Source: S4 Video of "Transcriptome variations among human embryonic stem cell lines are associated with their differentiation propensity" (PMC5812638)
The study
The authors compare gene expression by RNA-Seq in four human embryonic stem cell lines (H7, HUES1, HUES8 and HUES9), and test how the lines behave when differentiated towards neural or cardiac cells.

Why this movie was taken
It is one of four example movies, one per line, of cultures put through the same cardiac differentiation protocol; this one is HUES9. Cells on Matrigel were treated with CHIR99021 for 48 h, then with IWP2 for 2 days, in RPMI/B27 without insulin, and moved to RPMI/B27 at day 7; cultures were collected for analysis at day 15. The day of filming is not stated. Single panel, apparently transmitted light, with no fluorescent marker described; the colours do not report any molecule. No clock, scale bar or label is visible in the frames supplied; frame interval, magnification and playback speed are not stated. Many of the 643 frames are repeats (about 195 are distinct).

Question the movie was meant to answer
Is there any movement in the HUES9 culture after this protocol, and if so, where in the field and with what pattern over time?

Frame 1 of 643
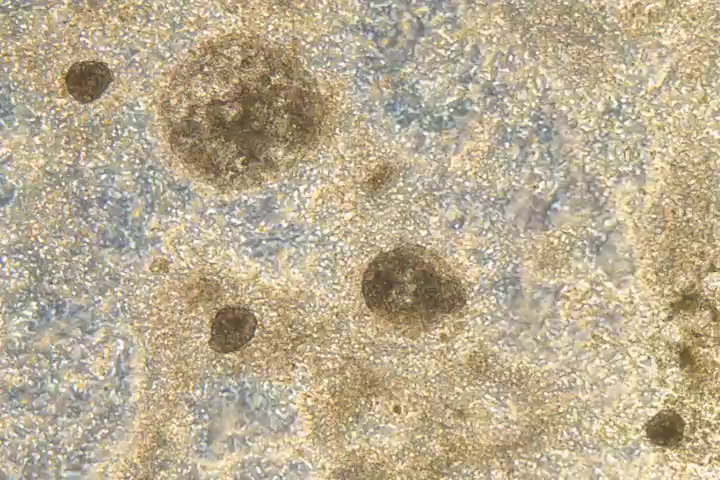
The HUES9 cells have been pushed through a two-step Wnt protocol and now form a dense, confluent culture of uneven thickness. In other work, CHIR99021 inhibits GSK3, stabilises β-catenin and drives pluripotent cells toward mesoderm. IWP2 then blocks Porcupine, so the cells stop secreting active Wnt and cardiac mesoderm can go on to form cardiomyocytes. Cardiomyocytes that mature enough contract spontaneously: pacemaker-like depolarisation opens calcium channels, the sarcoplasmic reticulum releases more calcium, sarcomeres shorten, and gap junctions spread the beat to coupled neighbours. Beating is therefore a functional readout, though a still culture could also hold immature or electrically silent cardiac cells.

In this frame the cells have packed into a granular sheet, with thicker, light-blocking ridges between thinner areas where single cells are easier to make out. Several compact, rounded aggregates sit on or in the sheet; the largest is mottled and looser at its rim, while the small ones are sharply bounded and probably very dense, perhaps with dying cells inside. Without a marker, none of these structures can be called cardiac by shape. One still image cannot show contraction either; the test is whether any patch, aggregate or sheet, shortens and relaxes repeatedly while its surroundings stay put or are passively tugged.

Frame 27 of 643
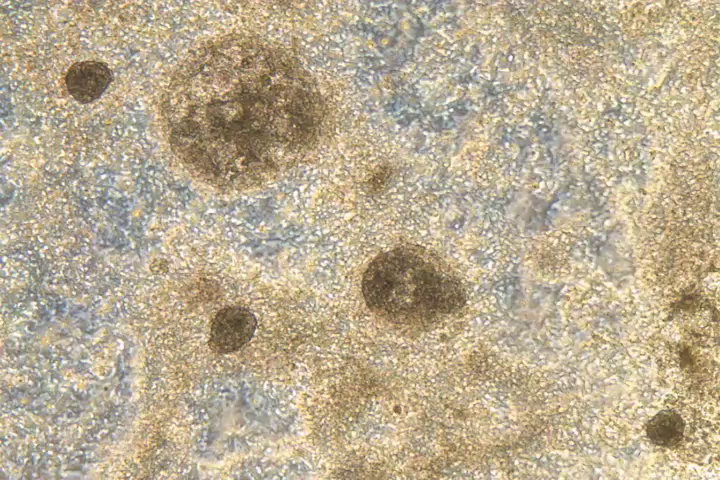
The HUES9 culture is already beating in one place. From frame 23 the small dense aggregate beside the oval one contracts: its texture and the edge away from the oval shift abruptly by about a pixel at most and hold the new place to frame 27. A step this fast, in one body of cells while the sheet around it stays still, is what a spontaneously firing group of cardiomyocytes would give as calcium rises and sarcomeres shorten. A small thick patch of sheet on the oval's other side also changes from about frame 15, less certainly because the picture is still sharpening there.

The large mottled aggregate, the oval one and the other small dense aggregates keep still over this interval, so the beat does not spread to them. They may be resting between beats of their own, or hold cells that are silent or not cardiac. Size and density therefore do not predict which aggregate is active. No marker proves that the contracting cells are cardiac.

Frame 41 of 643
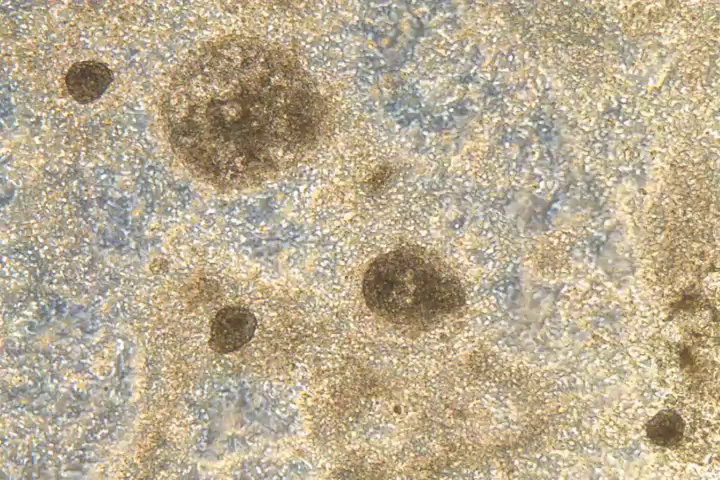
The beat in the small dense aggregate beside the oval one ends as its cells relax from about frame 31, and a second group then starts to contract. The small dense aggregate next to the large mottled one moves first, at about 37, the large one follows at 39 and the oval at 41. In both larger aggregates the rims are drawn toward the centre, so the softening of their mottling in the last frame is shortening tissue and not just compression.

Three bodies shortening within about four frames of one another suggests that one action potential passes between them, most simply through gap junctions among cells in the connecting sheet. Each of the two larger ones draws toward its own centre, so neither looks passively pulled by the other. The small aggregate that fired earlier does not join in, which implies a separate pacemaker with weak or no coupling to this group. The order is only as good as the two-frame sampling.

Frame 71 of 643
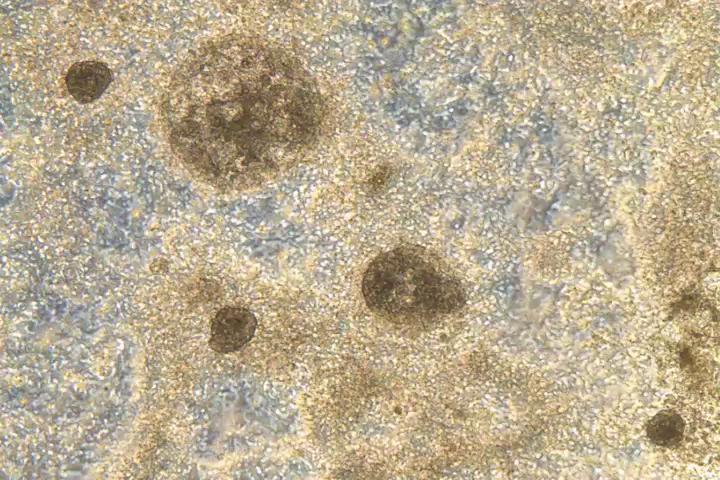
The large mottled aggregate, the oval one and the small dense one next to the large one complete a full beat here. Both larger aggregates are most contracted at about frames 43–47, ease outward over the next ten frames and are close to their resting shape by 57, where they stay to 71. Shortening took a few frames and relaxation longer, the usual asymmetry of a cardiac twitch: calcium is released quickly, then cleared more slowly by SERCA and the sodium-calcium exchanger so that the sarcomeres can lengthen. Human embryonic stem cell-derived cardiomyocytes have low SERCA levels and slow calcium transients (PMC4055054).

The small dense aggregate beside the oval has finished its own earlier beat and stays at rest. The culture therefore holds at least two groups with different timing. The quiet end of this interval is a pause between beats, in which pacemaker cells would be depolarising slowly toward their next firing.

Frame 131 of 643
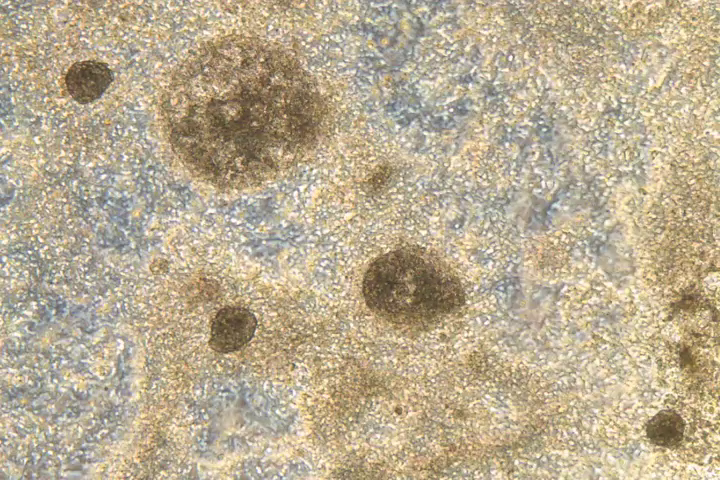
The culture fires from three separate places in this interval. The small dense aggregate beside the oval contracts alone at frame 91, 68 frames after its last beat, and relaxes by about 105. The small dense aggregate by the thick ridge shifts slightly at about 99–111, a much weaker movement. The large mottled aggregate and the oval one rest through both, so neither event spreads to them.

Their own next beat comes near the end. The small dense aggregate next to the large one starts at about 125, and the large and oval aggregates draw inward at 127–129 and are strongly contracted at 131. This is 88 frames after their previous beat, in the same three bodies and with the same small aggregate moving first, so its cells may hold the pacemaker or lie nearest to it. Independent timing in neighbouring aggregates argues for several small cardiac islands separated by cells that conduct poorly, and against drift, refocusing or a refresh of the whole picture.

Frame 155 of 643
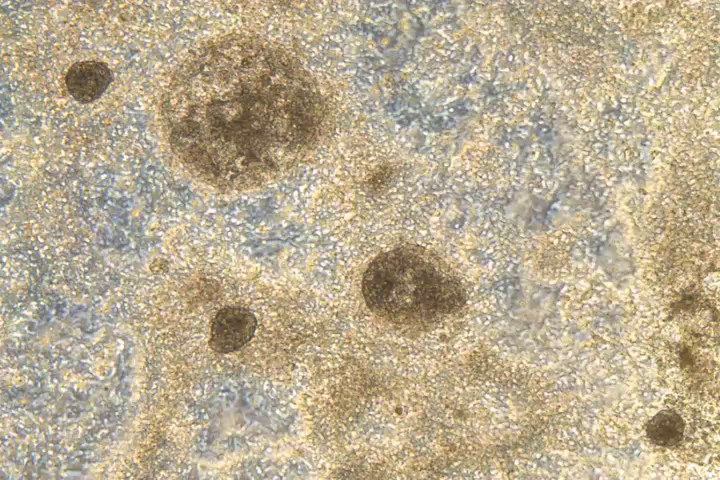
The large mottled and oval aggregates complete their beat: they stay contracted to about frame 137, ease outward by 141 and are close to rest by 149–155. As they begin to relax, the small dense aggregate beside the oval contracts at 139, holds for several frames and is itself relaxing by 147. One group shortening while its neighbour lengthens shows that the two are not driven by the same impulse here.

The sheet just outside the larger rims moves back out with them, and this movement fades within roughly half an aggregate radius. Cells there are passively tugged and released, so the contracting aggregates do transmit some force to attached tissue. The middle of the bridge between them shows no measurable pull, which makes simple dragging of one aggregate by the other unlikely. Calcium clearance in the relaxing group would explain why its return is slower than its onset.

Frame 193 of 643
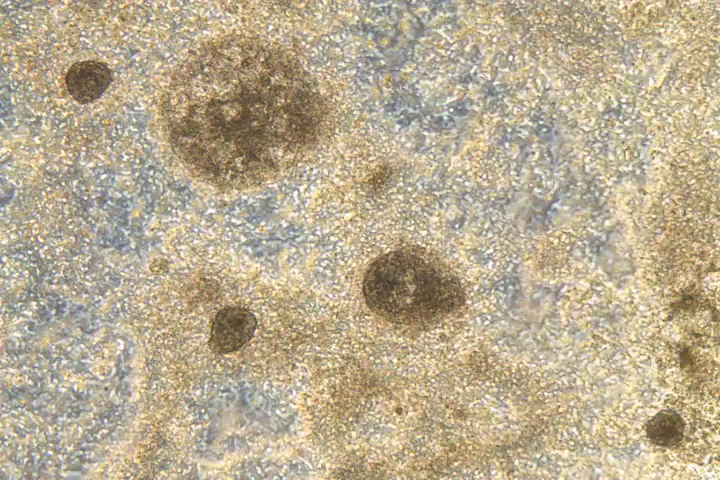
The impulse seems to start from a different place in this beat. The oval aggregate draws inward first, at frames 187–189, and the large mottled aggregate and the small dense one next to it follow at 193. In the last two beats that small aggregate moved first. The lag of about four frames and the reversed order fit an action potential travelling from the oval toward the others after its own cells reached threshold first. Shifts of the leading region from beat to beat are also known in other stem cell-derived cardiac cultures (PMC8920264).

The small dense aggregate beside the oval contracts at 187, almost together with it; one such coincidence cannot tell coupling from chance. The small dense aggregate by the thick ridge twitches weakly at about 161–169, 62 frames after its last movement, while all the others rest. The beat of the larger pair comes 60 frames after the one at 129.

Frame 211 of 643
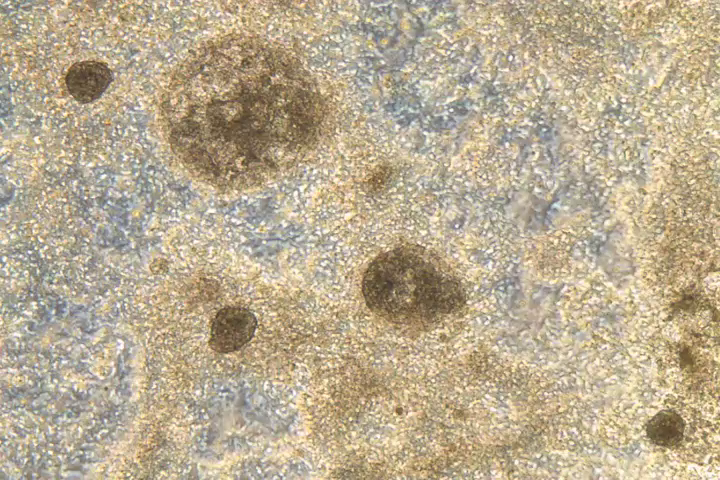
The contracted cells relax and the culture returns to rest. The large mottled and oval aggregates hold their shortened form to about frame 195, then ease outward from 197, quickly at first and more slowly afterwards, until they are at or near rest by 211. The small dense aggregates next to each of them settle over the same frames. The sheet at the larger rims eases back with them, as attached cells would when the pull is released.

The oval started this beat about four frames before the large aggregate, so the two were activated in sequence, yet their main relaxation overlaps. The slow tail of the return fits gradual clearance of calcium and sarcomere lengthening, helped by the elastic recoil of stretched neighbours. Repeated frames prevent a real duration from being given.

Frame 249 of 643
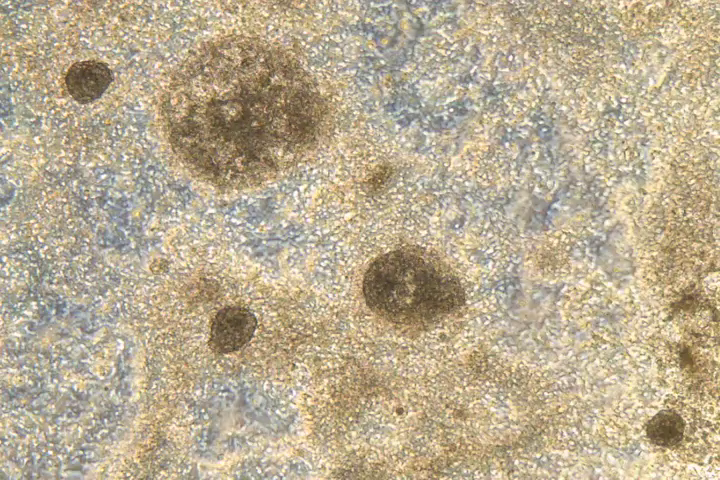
Four sites fire before this interval ends, at clearly different times. The small dense aggregate by the thick ridge twitches weakly from about frame 221. At 237 the small thick patch of sheet on the far side of the oval contracts, its cells darkening and drawing together while its surroundings stay still, so beating is not limited to the rounded aggregates. The small dense aggregate beside the oval contracts at 245.

The linked group follows almost at once: the small aggregate next to the large one moves at about 245, the large mottled aggregate at 247 and the oval at 249. This beat is again 60 frames after the previous one, and the order has gone back to starting from the side away from the oval. That order suggests the wave again starts at or near the small aggregate and reaches the oval last. Differently timed islands in one field imply several pacemakers joined incompletely, with non-cardiac or poorly conducting cells between them.

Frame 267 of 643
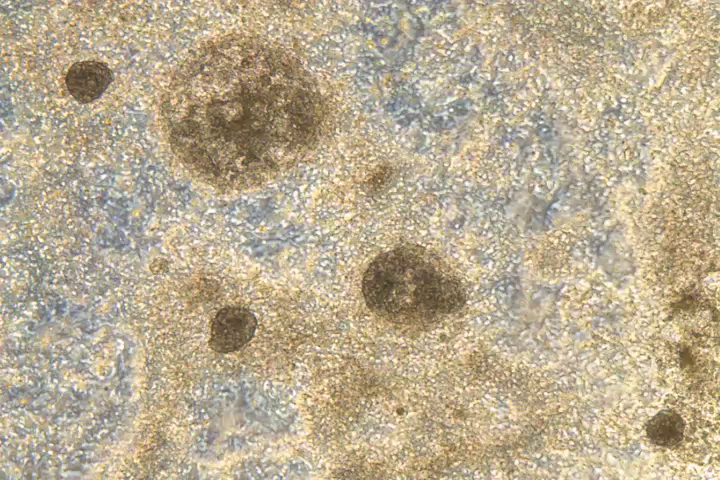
The linked group relaxes. The large mottled and oval aggregates are fully contracted at about frames 251–253, ease outward from 257 and are back at rest by 267. The small dense aggregate beside the oval, which fired nearly together with them, relaxes over about 253–261, and the ring of sheet around the larger rims is released with the tissue it is attached to.

The small thick patch beyond the oval does something different. After partly easing it tightens a second time at about 247–251, and only then settles, by about 267. Two closely spaced twitches from the patch alone could mean a triggered second action potential in cells whose calcium handling is unstable, or a second impulse entering from elsewhere. The second one comes as the oval contracts, so a spread from the oval is possible, though the cells between them do not visibly shorten.

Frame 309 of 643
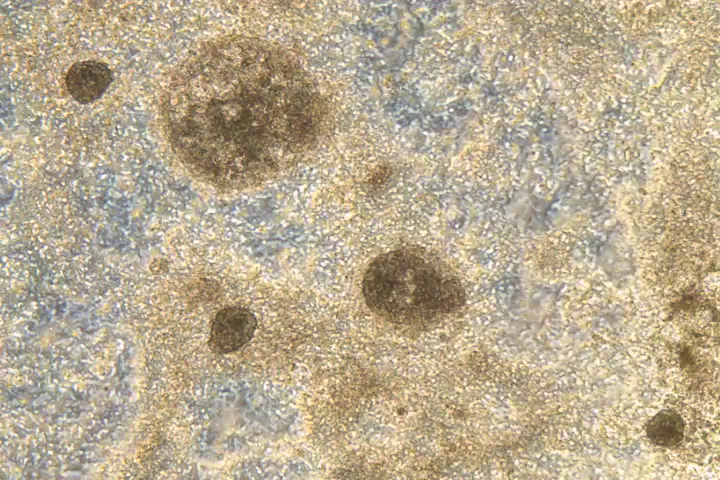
The linked group and its neighbour beat at nearly the same moment at the end of this interval. After resting since 267, the small dense aggregate next to the large one begins to move at about frame 305, and by 309 the large mottled aggregate, the oval one and the small dense one beside the oval are all contracted. The linked group has now fired three times running at spacings of 60 frames, which is a regular pacemaker over this stretch.

The small aggregate beside the oval has its own spacing, here 64 frames, and for three beats it has fired within a few frames of the linked group. That suggests a weak coupling which lets one group pull the other toward its timing, although similar rates could coincide by chance. The small dense aggregate by the thick ridge starts earlier, at about 295, and still follows its own slower course.

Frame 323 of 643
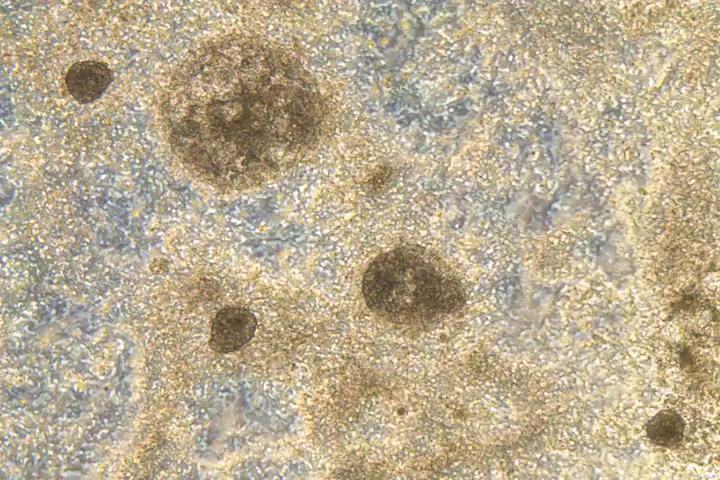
The contracted aggregates hold for a short time and then relax. The large mottled aggregate starts easing outward at about frame 315, the oval stays tighter to 317, and both are close to rest by 323. The small dense aggregate beside the oval relaxes over the same frames, and the attached ring of sheet moves back out with the larger rims.

The large aggregate begins to let go slightly before the oval, although their onsets could not be separated in this beat. A small regional difference in how long calcium stays high would explain that, as would a small activation delay hidden by the sampling. The course is the same as in the earlier beats: fast shortening, a brief hold and a slower return. This is the expected shape of a calcium-driven twitch. Repeated frames could still lengthen the hold, so its real duration is unknown.

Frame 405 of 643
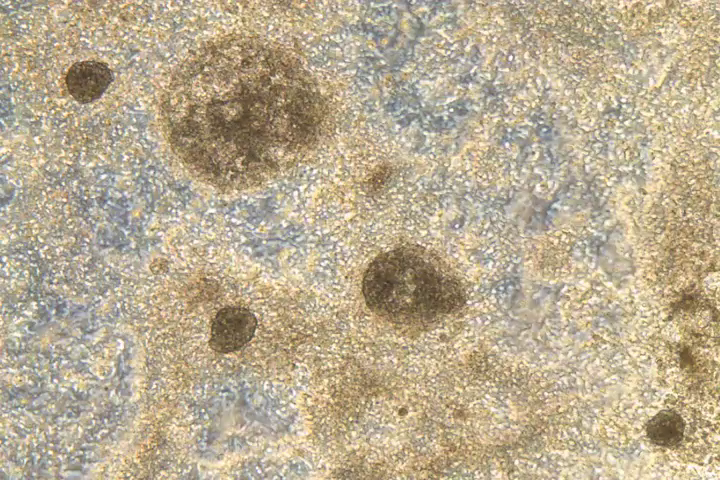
The two neighbouring rhythms come apart and the linked group then beats again. The small dense aggregate beside the oval contracts alone at frame 371 and relaxes from about 379. The linked group follows late: the oval draws inward at 383–385, the large mottled aggregate and the small one next to it at about 387, and all return to near rest by 401–405. This is 76 frames after the last beat, against 60 for the three before it, so the linked rhythm slows without skipping a beat.

The oval leads, as it did at 189, and both times the lag to the large aggregate was about four frames. Probably the usual starting region was late and the oval's cells reached threshold first. A neighbour that is in step for three beats and then fires 14 frames early fits weak, intermittent coupling. In cultures where cardiac cells are joined through fibroblasts, synchrony is likewise lost and regained (PMC3123623).

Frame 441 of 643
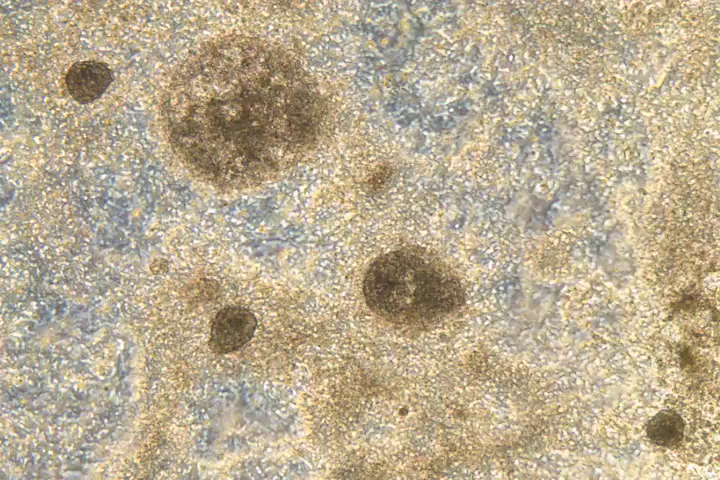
Several islands fire again, and the two neighbouring rhythms fall back into step. The small dense aggregate by the thick ridge twitches weakly at about frame 411. At 411–435 the small thick patch beyond the oval contracts twice in close succession, as it did near 237–251. Its second twitch comes before the oval contracts this time, so the oval did not trigger it; a paired discharge arising in the patch itself is more likely.

By 439 the large mottled aggregate and the small dense one beside the oval contract, and the oval is fully drawn in by 441. The small aggregate next to the large one again appears to move earlier, although a refresh of the picture at that moment makes its exact frame unsure. This beat is 56 frames after the last, so the pause before 385 was a single long interval. The patch, the ridge aggregate and the linked group each keep their own timing, as separate pacemakers would.

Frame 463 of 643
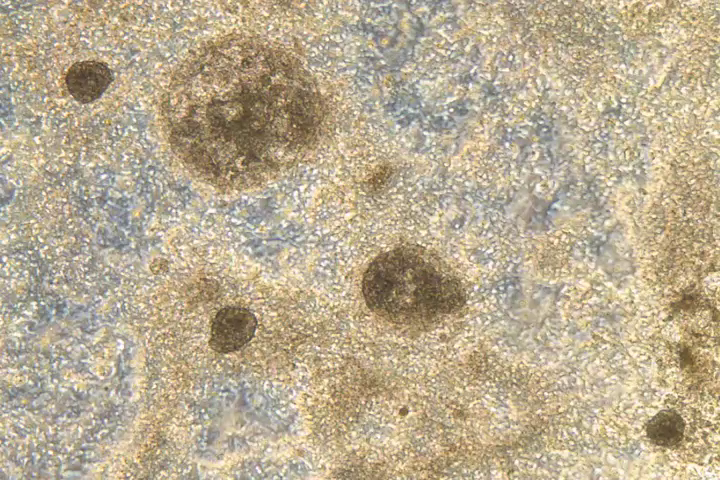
The linked group relaxes and the whole field then rests. The large mottled and oval aggregates stay contracted to about frame 445, ease outward from 447, drop to a third or less of their full contraction by about 449 and reach rest at about 459. The small dense aggregate beside the oval lengthens over the same frames, having fired within a few frames of them. The sheet attached to the larger rims is released as they expand.

The quick first part of the return followed by a slow tail fits falling calcium, then the passive settling of tissue that was pulled out of shape. Nothing contracts between the end of this relaxation and 463, so even with several pacemakers in one field there are periods when all of them are in diastole. In that phase pacemaker-like cells would be depolarising slowly toward threshold.

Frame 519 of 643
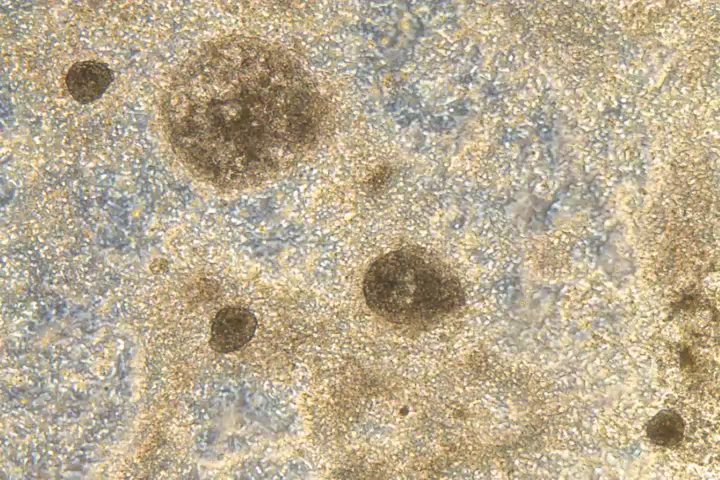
The neighbouring rhythms separate for a second time before the linked group beats. The small dense aggregate beside the oval contracts alone at frame 495 and has relaxed by about 505, while the small one by the thick ridge makes its strongest twitch so far at about 503. Neither event triggers the linked group, which stays at rest.

The linked group fires on its own schedule: the small dense aggregate next to the large one begins at about 511–513, and the large mottled and oval aggregates draw inward at 515 and are fully contracted by 519. The spacing is 74 frames, another long interval. As at 371, the small aggregate beside the oval kept close to its own rate when the linked group was late, now firing 20 frames ahead of it. If the two were strongly coupled, the faster one should have captured the slower; that it did not argues for poor conduction between them.

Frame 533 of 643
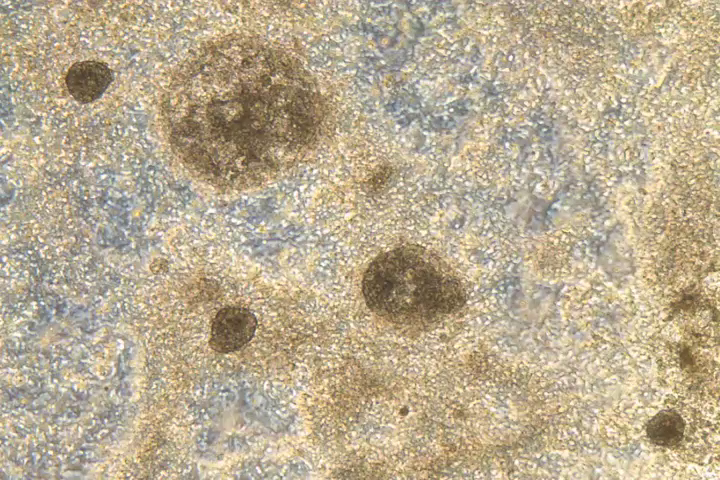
The linked group relaxes through this interval. The large mottled and oval aggregates are still fully contracted at frame 521, begin to ease outward at 523, have lost more than half of their contraction by 525 and are at or close to rest by 533. The small dense aggregate next to the large one settles with them, and that by the thick ridge has also finished its own twitch.

The return is gradual, with a fast phase and a slow tail, as expected when calcium is pumped back into the sarcoplasmic reticulum and out of the cell while sarcomeres lengthen. It is not a single step, which is further evidence for muscle relaxation and against an abrupt video refresh. The small aggregate beside the oval stays quiet throughout, as it already relaxed from its separate beat.

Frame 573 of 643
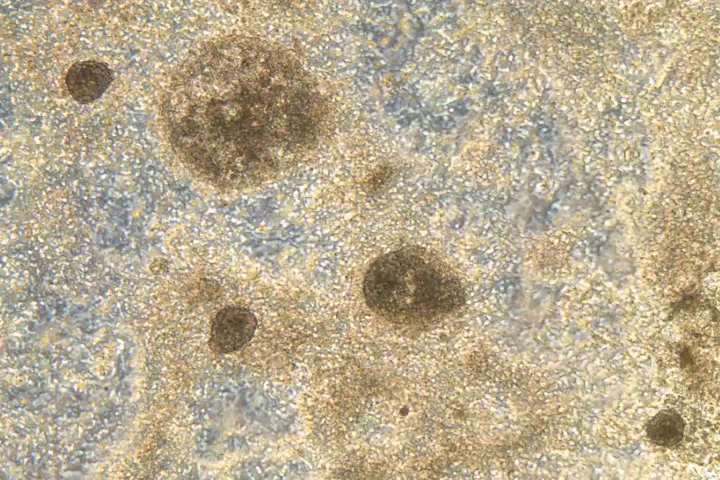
The linked group rests until about frame 567 and then beats again, with its neighbour in step. The small dense aggregate next to the large one moves first at about 567, the large mottled aggregate at 569–571 and the oval at 573. The small dense aggregate beside the oval contracts at 571. The interval is 58 frames for the linked group and 76 for this neighbour, so the two have come back together after the neighbour's longer pause.

The activation order, small aggregate, then large, then oval, is again consistent with a wave that starts at the end of the group away from the oval. Loss and recovery of synchrony now seen twice between the linked group and its neighbour suggests a connection near the limit of conduction, or two similar clocks drifting past each other. The thick patch of sheet and the ridge aggregate stay quiet in this interval.

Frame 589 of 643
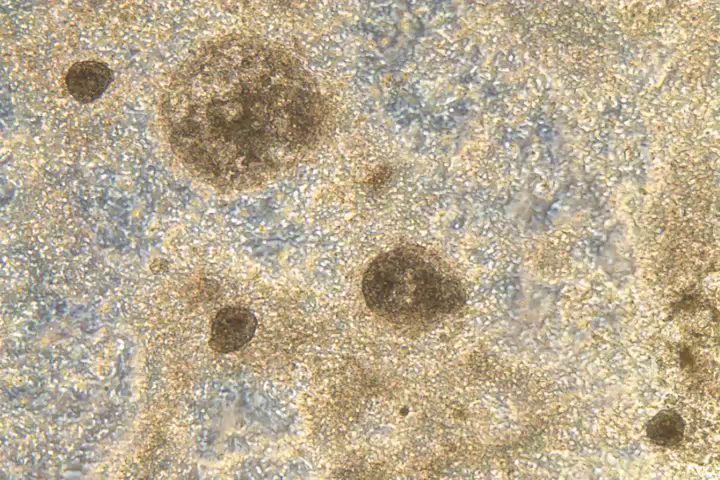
The linked group and the small dense aggregate beside the oval relax together. The large mottled and oval aggregates hold to about frame 577, ease outward from 579 and reach rest by about 589; the ring of sheet tugged by their rims returns with them. The small aggregate beside the oval lengthens over about 579–589.

The same course has followed every earlier beat of this group: fast shortening, a short hold, and a slower return with a tail. Such a fixed shape at variable intervals is what calcium-driven twitches triggered by an imperfectly regular pacemaker would give. The interval between beats varies while the beat itself hardly does, so the variation probably lies in the time taken to reach threshold, not in contraction. The ridge aggregate and the thick patch remain at rest.

